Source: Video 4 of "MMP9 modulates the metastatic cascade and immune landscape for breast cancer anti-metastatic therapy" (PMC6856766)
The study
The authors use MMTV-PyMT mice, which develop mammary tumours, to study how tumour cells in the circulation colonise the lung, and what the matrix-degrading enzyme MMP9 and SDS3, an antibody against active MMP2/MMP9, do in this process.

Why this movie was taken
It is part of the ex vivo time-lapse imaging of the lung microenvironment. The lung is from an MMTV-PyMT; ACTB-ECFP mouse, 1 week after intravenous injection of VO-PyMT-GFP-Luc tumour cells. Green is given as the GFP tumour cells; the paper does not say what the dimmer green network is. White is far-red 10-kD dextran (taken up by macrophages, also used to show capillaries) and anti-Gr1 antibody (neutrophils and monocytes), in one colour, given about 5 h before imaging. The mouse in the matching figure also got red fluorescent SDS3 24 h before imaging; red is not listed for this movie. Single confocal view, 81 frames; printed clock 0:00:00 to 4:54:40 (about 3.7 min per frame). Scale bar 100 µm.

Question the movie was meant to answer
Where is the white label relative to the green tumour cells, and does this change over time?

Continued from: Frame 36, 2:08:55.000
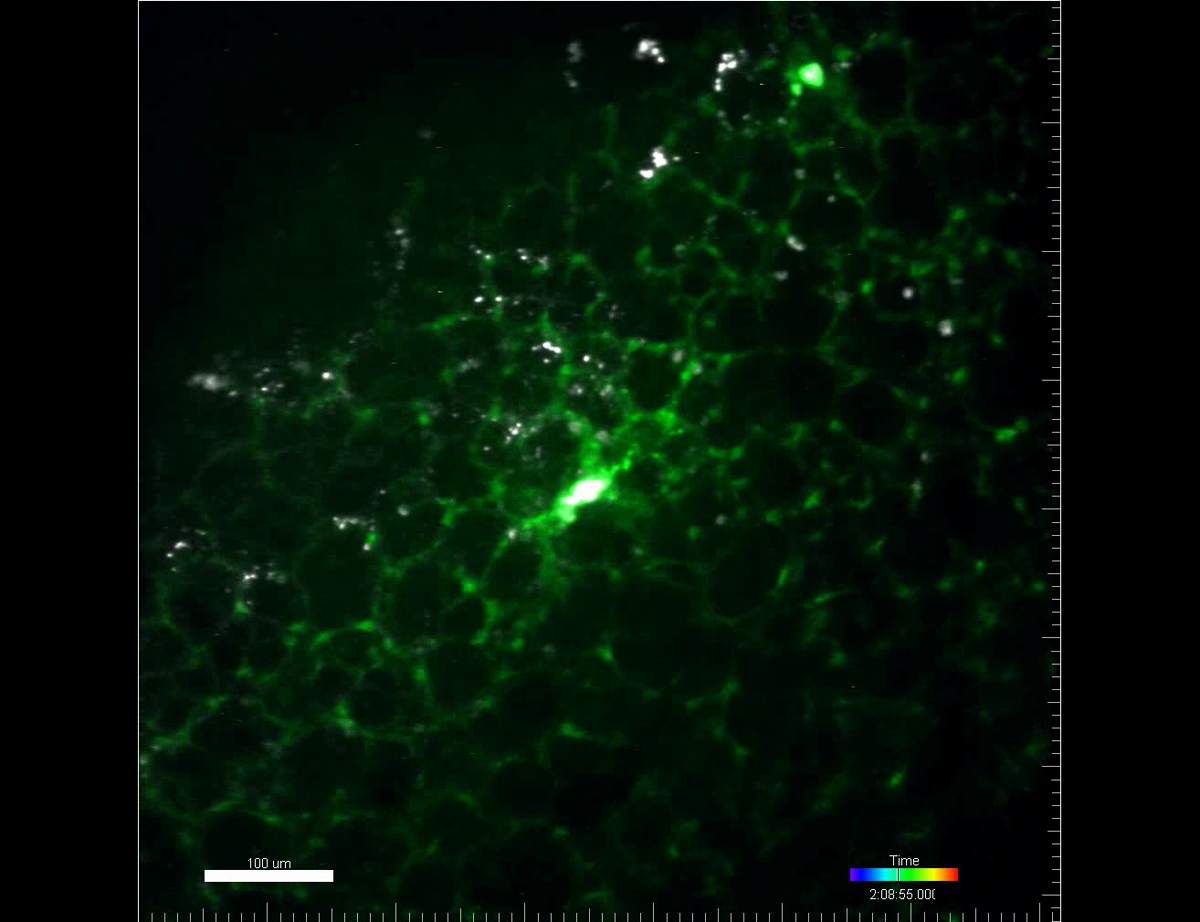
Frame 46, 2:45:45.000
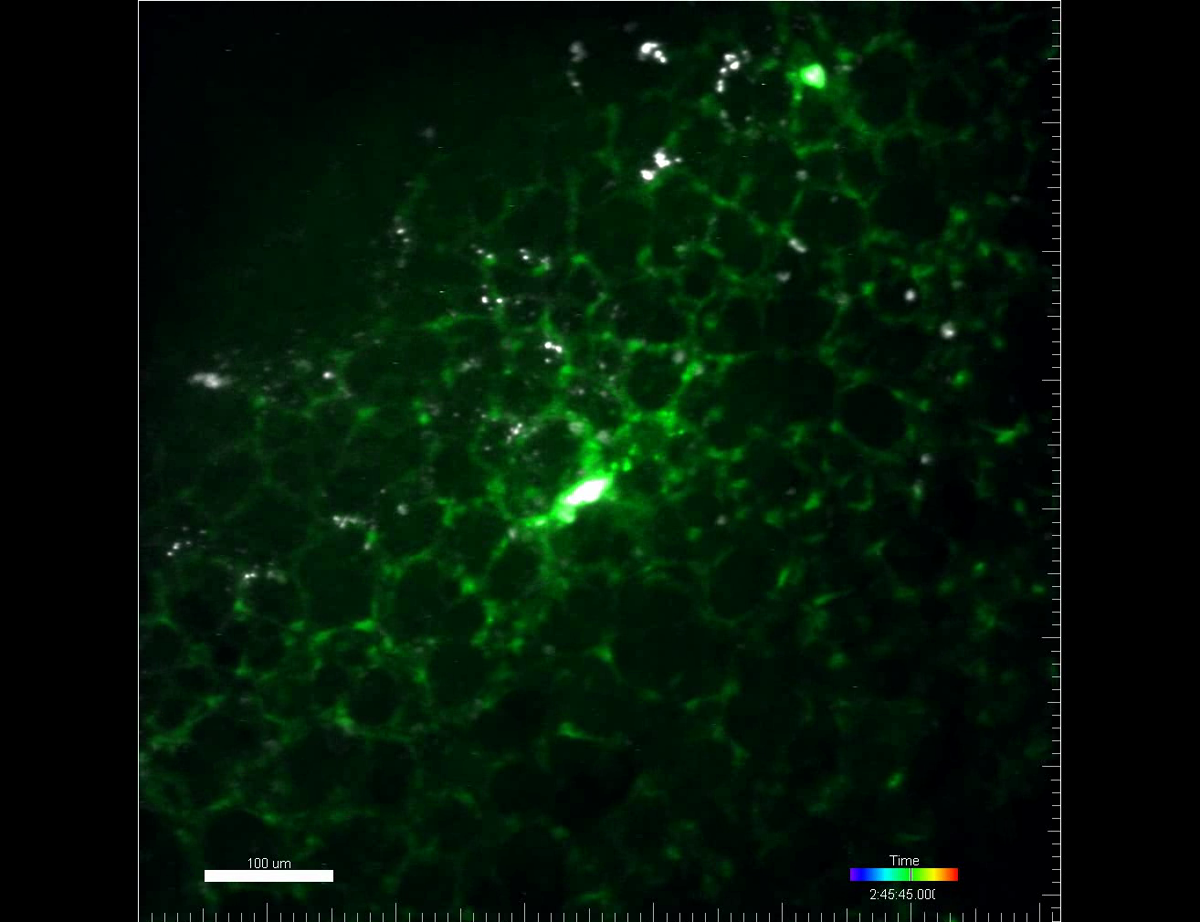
The far-red labelled myeloid cells near the large tumour body remain in place for another 37 minutes, but other material now moves through the same alveolar walls. Between about 2:20 and 2:31 a small GFP-bright spot, which also carries far-red signal at first, shifts about 44 µm along the wall to the left of the large body, away from it, at roughly 4 µm per minute. In Video 3, the same recording with SDS3 displayed, it sits inside an SDS3-bearing cell that crawls with it. A host phagocyte carrying tumour debris fits, but the GFP origin of the spot is not proven. Motile cells like this show that the excised lung still supports migration, so the stillness of the labelled cells is probably their own state.

Beside the compact tumour cell, the GFP beads string out along the wall, change spacing and leave one lasting bead by the end. The tumour cell itself stays angular and in place.

The two rounded cells at the large body's upper end have now stayed beside it for about 2 h 46 min, and the fainter one at its lower end is still there. The dextran puncta above the tumour become fewer and fainter while nearby alveolar walls stay as clear or sharpen, so far-red bleaching may contribute alongside focus. Dextran breakdown or release is possible but untested. The GFP beads along the large body's upper arm look more separate, and whether they are tumour processes or fragments remains unresolved.

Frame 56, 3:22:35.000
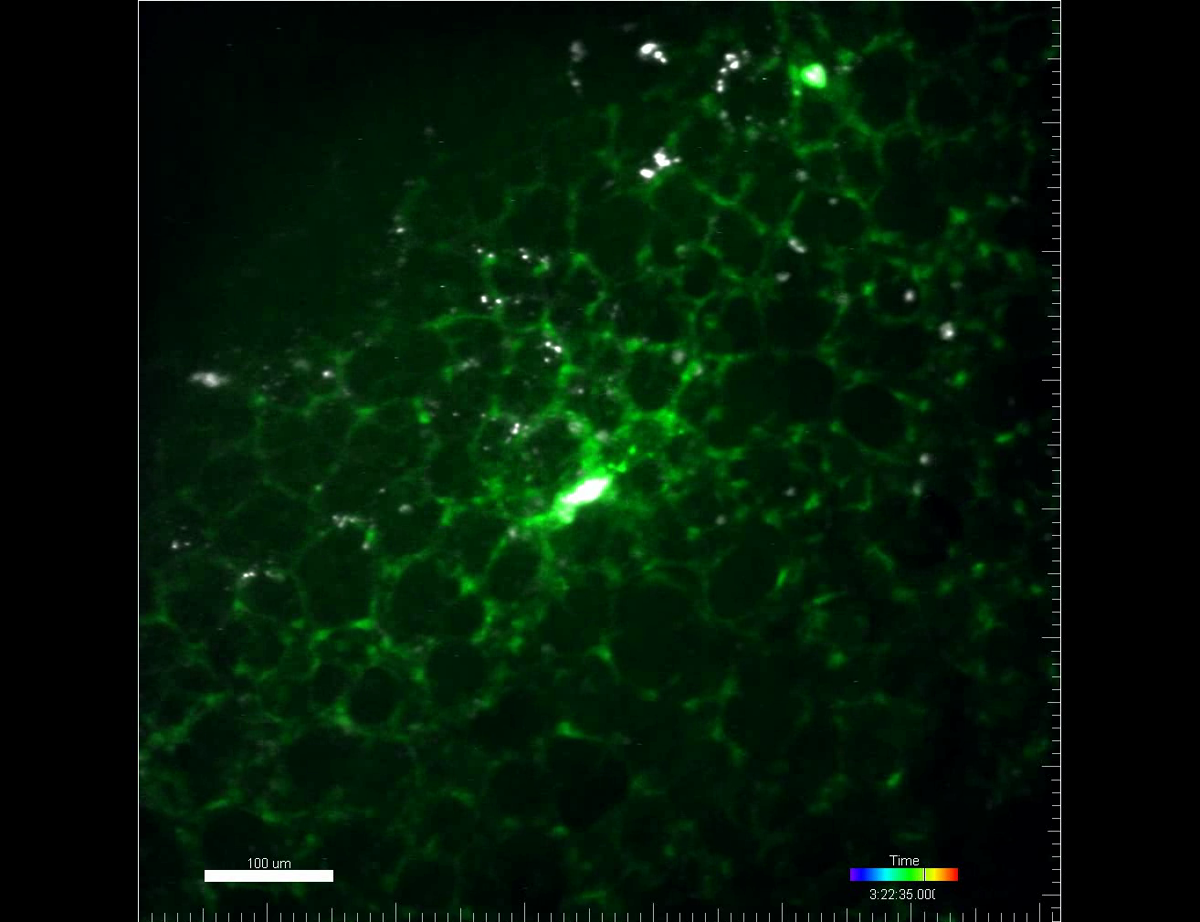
The myeloid cells around the large tumour body remain stationary for another 37 minutes, so the two rounded cells at its upper end have now stayed beside it for about 3 h 22 min. The fainter cell at its lower end also persists, and no labelled cell can be followed arriving there.

Near the compact tumour cell, however, a spot bearing both GFP and far-red signal is on the move. From about 2:53 to 3:08 it shifts 12-15 µm between frames, back and forth along the alveolar wall, and then settles about 60 µm from the tumour cell's centre. Video 3 shows an SDS3-bearing cell around it making the same moves. At 3-4 µm per minute this is a pace a crawling leukocyte could make; the double signal could mean a dextran- or Gr1-labelled cell that has taken up tumour material, or two overlapping sources. Migration therefore still works in this excised lung, and loss of activity in culture is a poor explanation for the still cells.

The macrophage-like clusters above the large tumour body keep their dextran in discrete puncta, without obvious spread through the cell, which fits continued storage in endosomes or lysosomes. Several puncta dim slightly while the alveolar walls stay clear, so bleaching may contribute. A rounded spot about 150 µm to the right of the tumour instead becomes clearer in place, so focus probably still shifts locally. Neither tumour body migrates.

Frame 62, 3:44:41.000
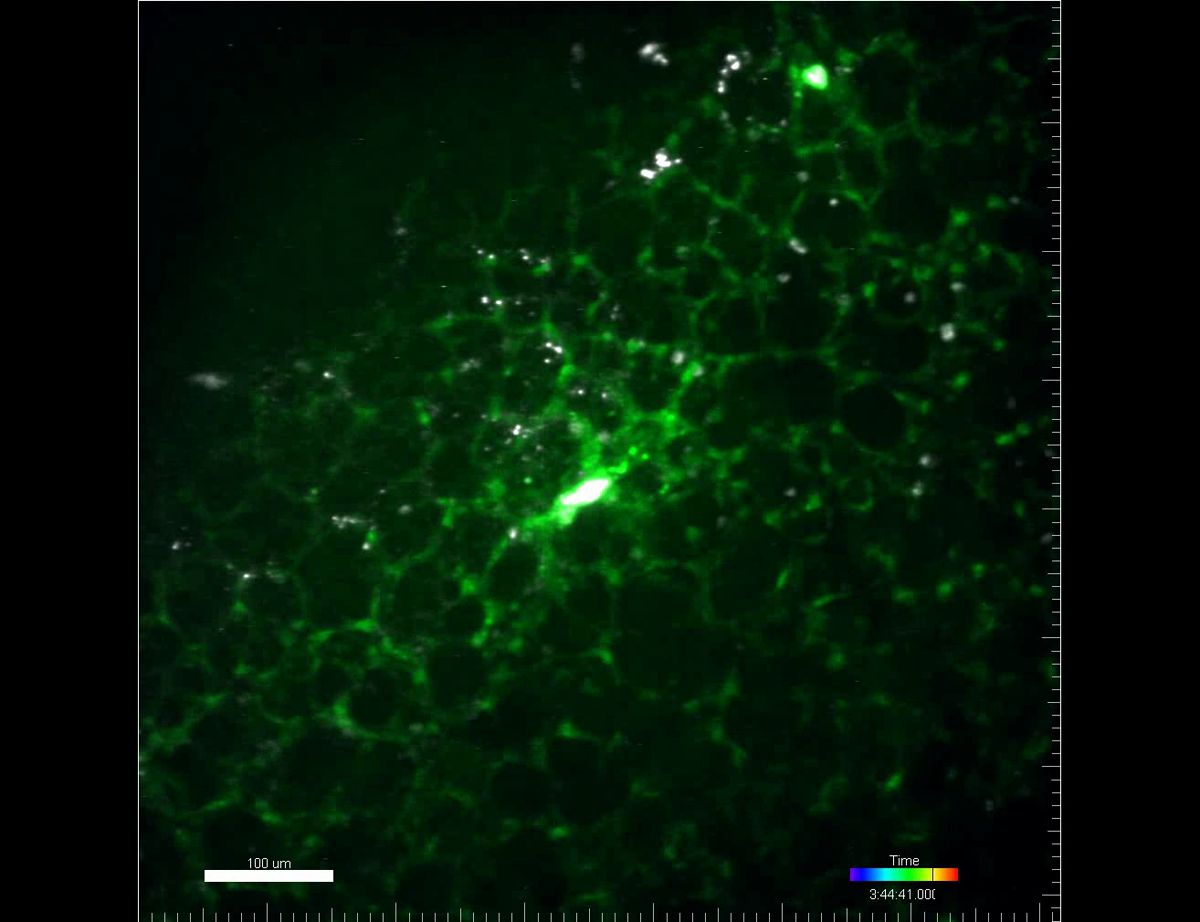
The myeloid cells near the large tumour body still hold their places after another 22 minutes, so the two rounded cells at its upper end have now stayed beside it for about 3 h 45 min. No labelled cell can be followed approaching.

Most of the change comes late, chiefly in the last four minutes, and again fits the lung shifting through focus. Dextran puncta become distinct in place about 75 µm above the tumour, the cell at its lower end brightens, and spots to its right sharpen, while clusters and alveolar walls toward the lung edge dim together. Recruitment or fresh uptake would not dim the walls elsewhere.

The lower-end cell's recovery means its earlier fading was at least partly focus, not departure. It is still well below its peak of the first two hours, so bleaching or incomplete return of focus remains possible.

GFP beads along the tumour's upper arm sharpen, and a separate GFP spot to the left of the body becomes bright; because both coincide with the shift, neither shows fragmentation. The compact tumour cell keeps the same angular outline. The far-red signal inside both tumour bodies goes on broadening slowly while the GFP-bright area of the large body ends no larger than at the start, so this change does not simply follow focus.

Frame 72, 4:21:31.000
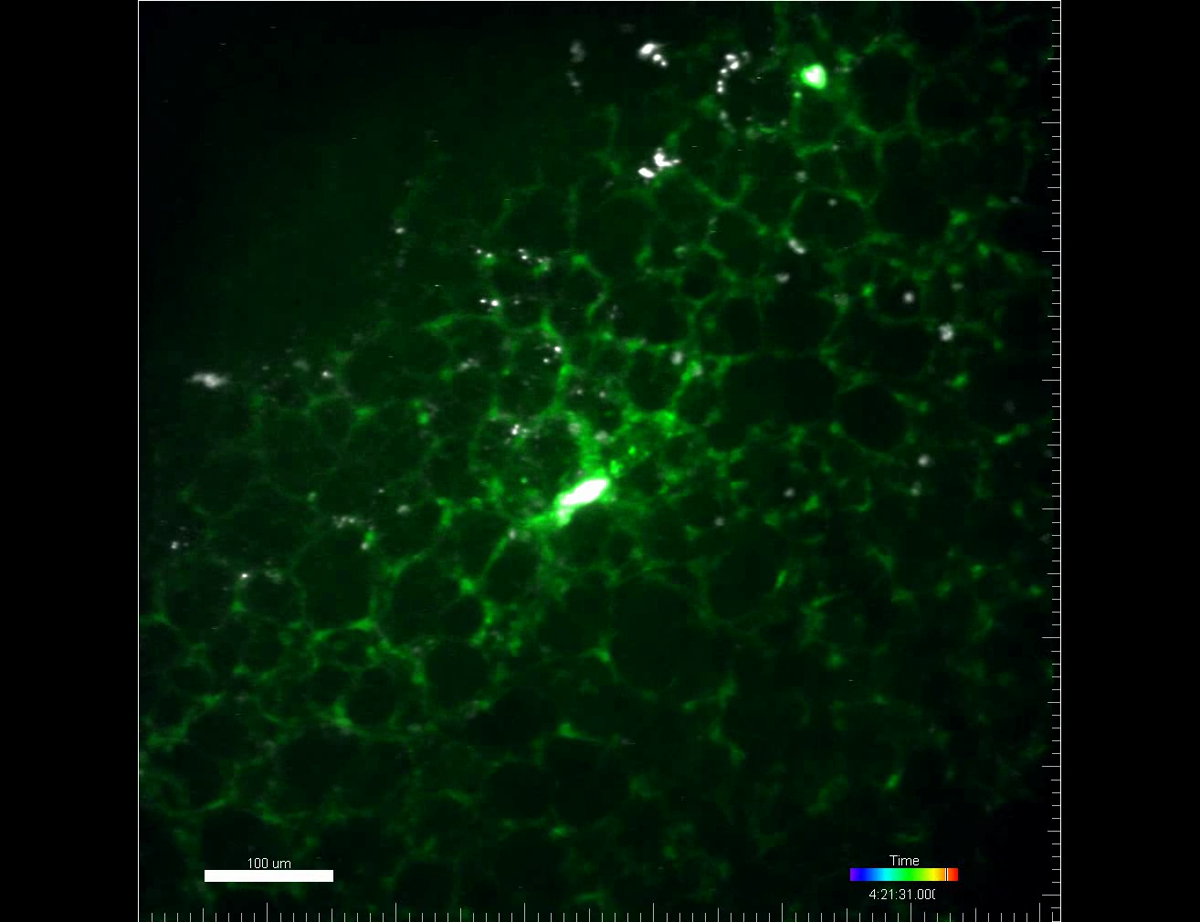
The myeloid cells beside the large tumour body remain in place as the lung shifts back through focus, mostly after about 4:03. The two rounded cells at its upper end have now stayed there for about 4 h 21 min, and no labelled cell can be followed arriving or leaving.

The cell at the tumour's lower end brightens a little more until about 4:03, then fades with the dextran puncta about 75 µm above it, while clusters toward the lung edge brighten as alveolar walls appear around them. The edge cells therefore still hold their dextran after more than four hours, and the losses near the tumour do not show departure or release.

One pair of puncta about 160 µm above the tumour draws about 3 µm closer together. Endosomes moving inside a stationary macrophage could do this, but so could a new optical section.

The compact tumour cell stays angular and does not round up as focus returns, which supports a lasting change of shape. Along the large body's upper arm, some beads blur, while the one next to the body becomes broader and rounder; this could be a bleb or process of the tumour cell, or a different section of it.

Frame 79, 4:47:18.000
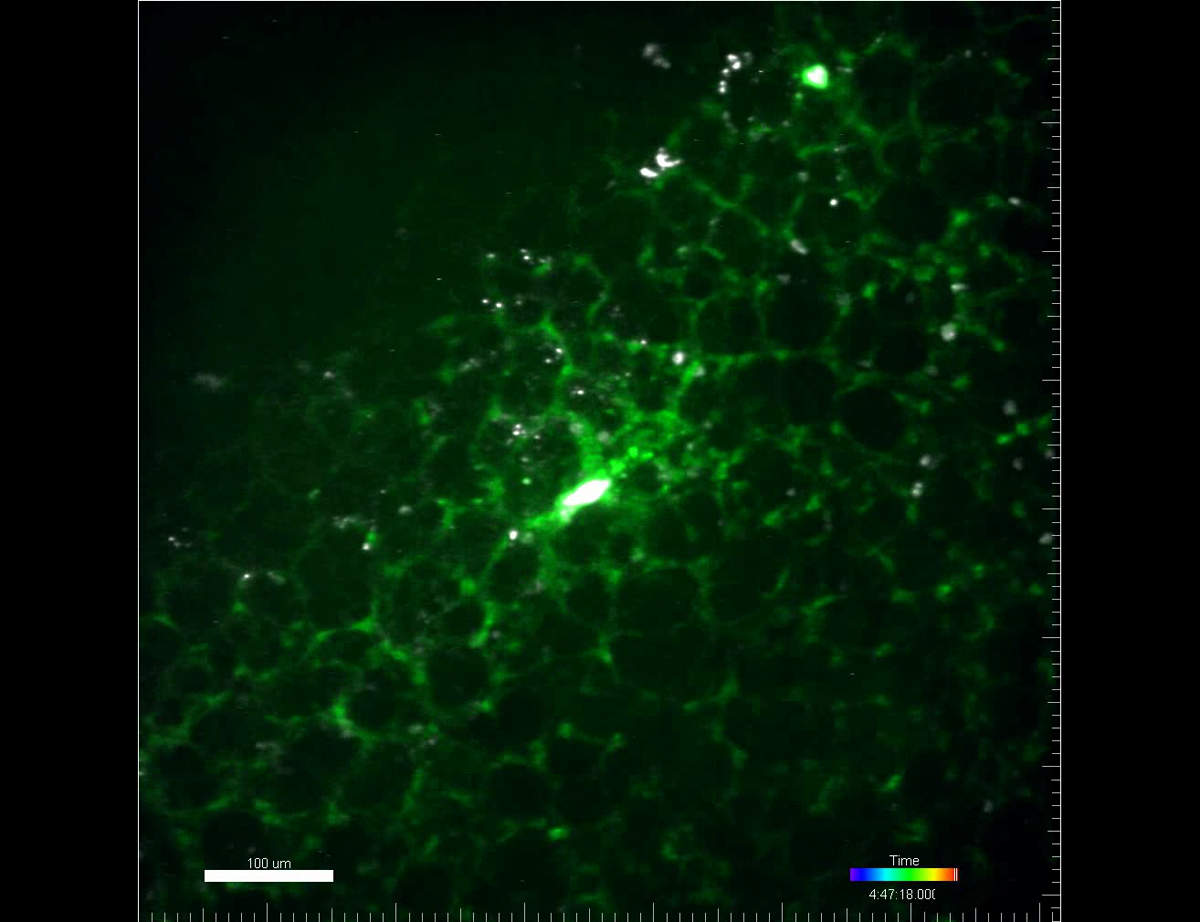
The myeloid cells still hold their places beside the large tumour body, and the two rounded cells at its upper end have now stayed there for about 4 h 47 min. No labelled cell can be followed arriving or leaving.

The lung instead rocks through focus. The cell at the tumour's lower end and the dextran puncta about 75 µm above it sharpen by about 4:32, weaken again, then return most clearly in the last four minutes. In that last step, clusters and alveolar walls toward the lung edge dim. Such repeated, reversible changes without displacement do not fit recruitment or steady uptake. They also show that these cells still store dextran in discrete puncta, probably endosomes or lysosomes.

The puncta pair about 160 µm above the tumour lies slightly wider apart again. Endosomes shifting within one macrophage or a change of section could both explain this. The upper-arm beads also sharpen with focus, while neither tumour body migrates.

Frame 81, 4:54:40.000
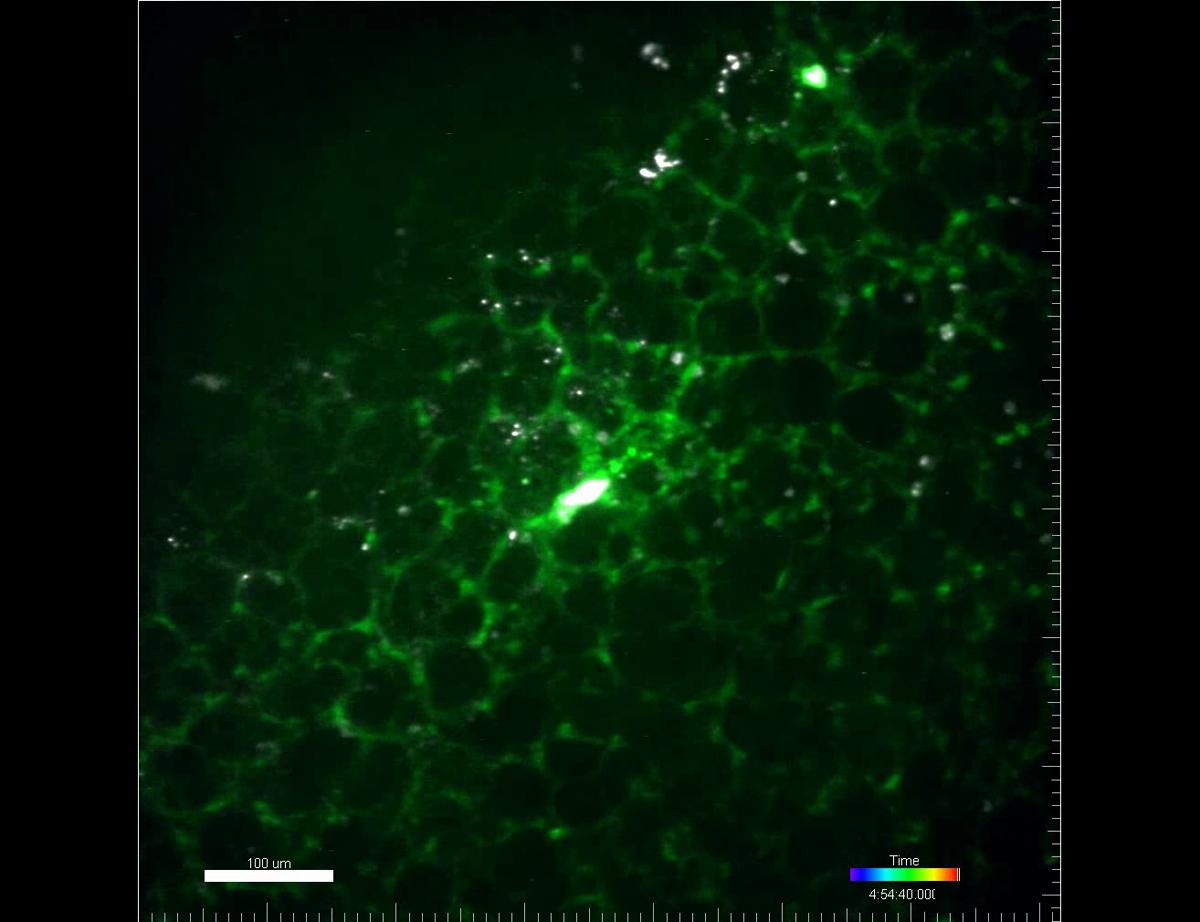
The far-red labelled myeloid cells keep their places to the end, so the movie shows stable proximity to the tumour for almost five hours, with no traceable recruitment to the large body. The two rounded cells remain at its upper end and the labelled cell at its lower end, which keeps its brightness. Most other labelled cells still lie elsewhere along the alveolar walls.

The lung shifts focus slightly once more, mainly in the last 3.7 minutes: puncta beside the upper arm and around the alveoli below the tumour weaken, while some clusters and walls toward the lung edge become a little clearer. These macrophage-like cells have therefore kept their dextran, probably in endosomes or lysosomes.

The compact tumour cell ends angular, with a small GFP bead on the wall beside it, and neither tumour body has migrated. The far-red core of the large body now covers about 2.5 times its starting area, although the GFP-bright area around it has not grown. Dextran entering the tumour cells could do this, but GFP is saturated there, so rising GFP spilling into the far-red display is equally possible. Lasting proximity could allow local signalling or MMP9 delivery, but neither is shown here.

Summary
Far-red labelled myeloid cells stay beside GFP tumour cells in living lung for almost five hours, while small GFP-bright spots move nearby. The alveolar walls carry the capillaries where tumour cells injected into a vein usually lodge. Here they hold one elongated GFP-bright body, probably several tumour cells, and one compact body the size of a single cell. Clusters of far-red puncta are probably macrophages storing dextran in endosomes or lysosomes; smoother round spots may be Gr1-labelled neutrophils or monocytes. Two round cells sit about 40 µm from the large body's centre, at its upper end, from 0:00:00 to 4:54:40, and a labelled cell at its lower end is clear by 0:36:50 and still there at the end. Most brightness changes track the lung shifting back and forth through focus, with bleaching adding some loss. Neither tumour body migrates, but the compact one changes from oval to angular by about 1:50 and stays so. Excision does not explain the stillness: Video 3, the same recording with SDS3 displayed, shows many SDS3-bearing cells crawling (about 1.6 µm per minute in rough tracking). Slow neutrophils are also reported in lung slices from mice with mammary tumours (PMC12420820), so arrest may be the cells' own state.

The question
Far-red label lies mainly along alveolar walls away from tumour, with a few labelled cells close to the large GFP body. Those cells barely move: the two at its upper end keep their places to within about 2 µm. Label within 100 µm of the body, relative to the rest of the field, rises from 0.9 to 2.3 by 1:50:30 but falls to 1.4 by 2:08:55, mostly in one focus shift, so it does not show accumulation. No labelled cell is seen arriving at the large body. One spot with both GFP and far-red signal does move along the wall near the compact cell, from about 2:53 to 3:08. The movie answers the question partly. A single drifting plane cannot prove contact, one field cannot show enrichment, and shared labels leave identity uncertain.

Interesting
1. The far-red core of the large tumour body grows steadily from about 150 to 385 µm², through every focus shift, and the compact cell's core also grows, while the large body's GFP-bright area does not and other far-red label fades. Tumour cells might take up dextran, but saturated GFP spilling into the far-red display is equally plausible. Confidence is high for the change, low for the cause. Raw unsaturated channels and mice without far-red label would test this.

2. GFP-bright spots travel along alveolar walls: about 44 µm between 2:20 and 2:31 beside the large body, and in 12-15 µm steps near the compact cell from about 2:53 to 3:08. In Video 3 both lie inside crawling SDS3-bearing cells, so host phagocytes may be carrying tumour fragments. Confidence is high for the movement, moderate for the carrying cell, low for tumour origin, since host ECFP or autofluorescence could contribute. Membrane-labelled tumour cells, leukocyte markers and fast three-dimensional imaging would test it.

3. A GFP bead appears at the compact tumour cell's edge at 2:05-2:09, soon after its shape change; beads string out along the wall and one persists to the end. The cell could be shedding fragments or sending out a process, or a GFP-bearing host cell could lie against it. Confidence is moderate that this is more than focus, because no bead was there when the lung edge was in focus at the start. A z-stack time series would separate these.

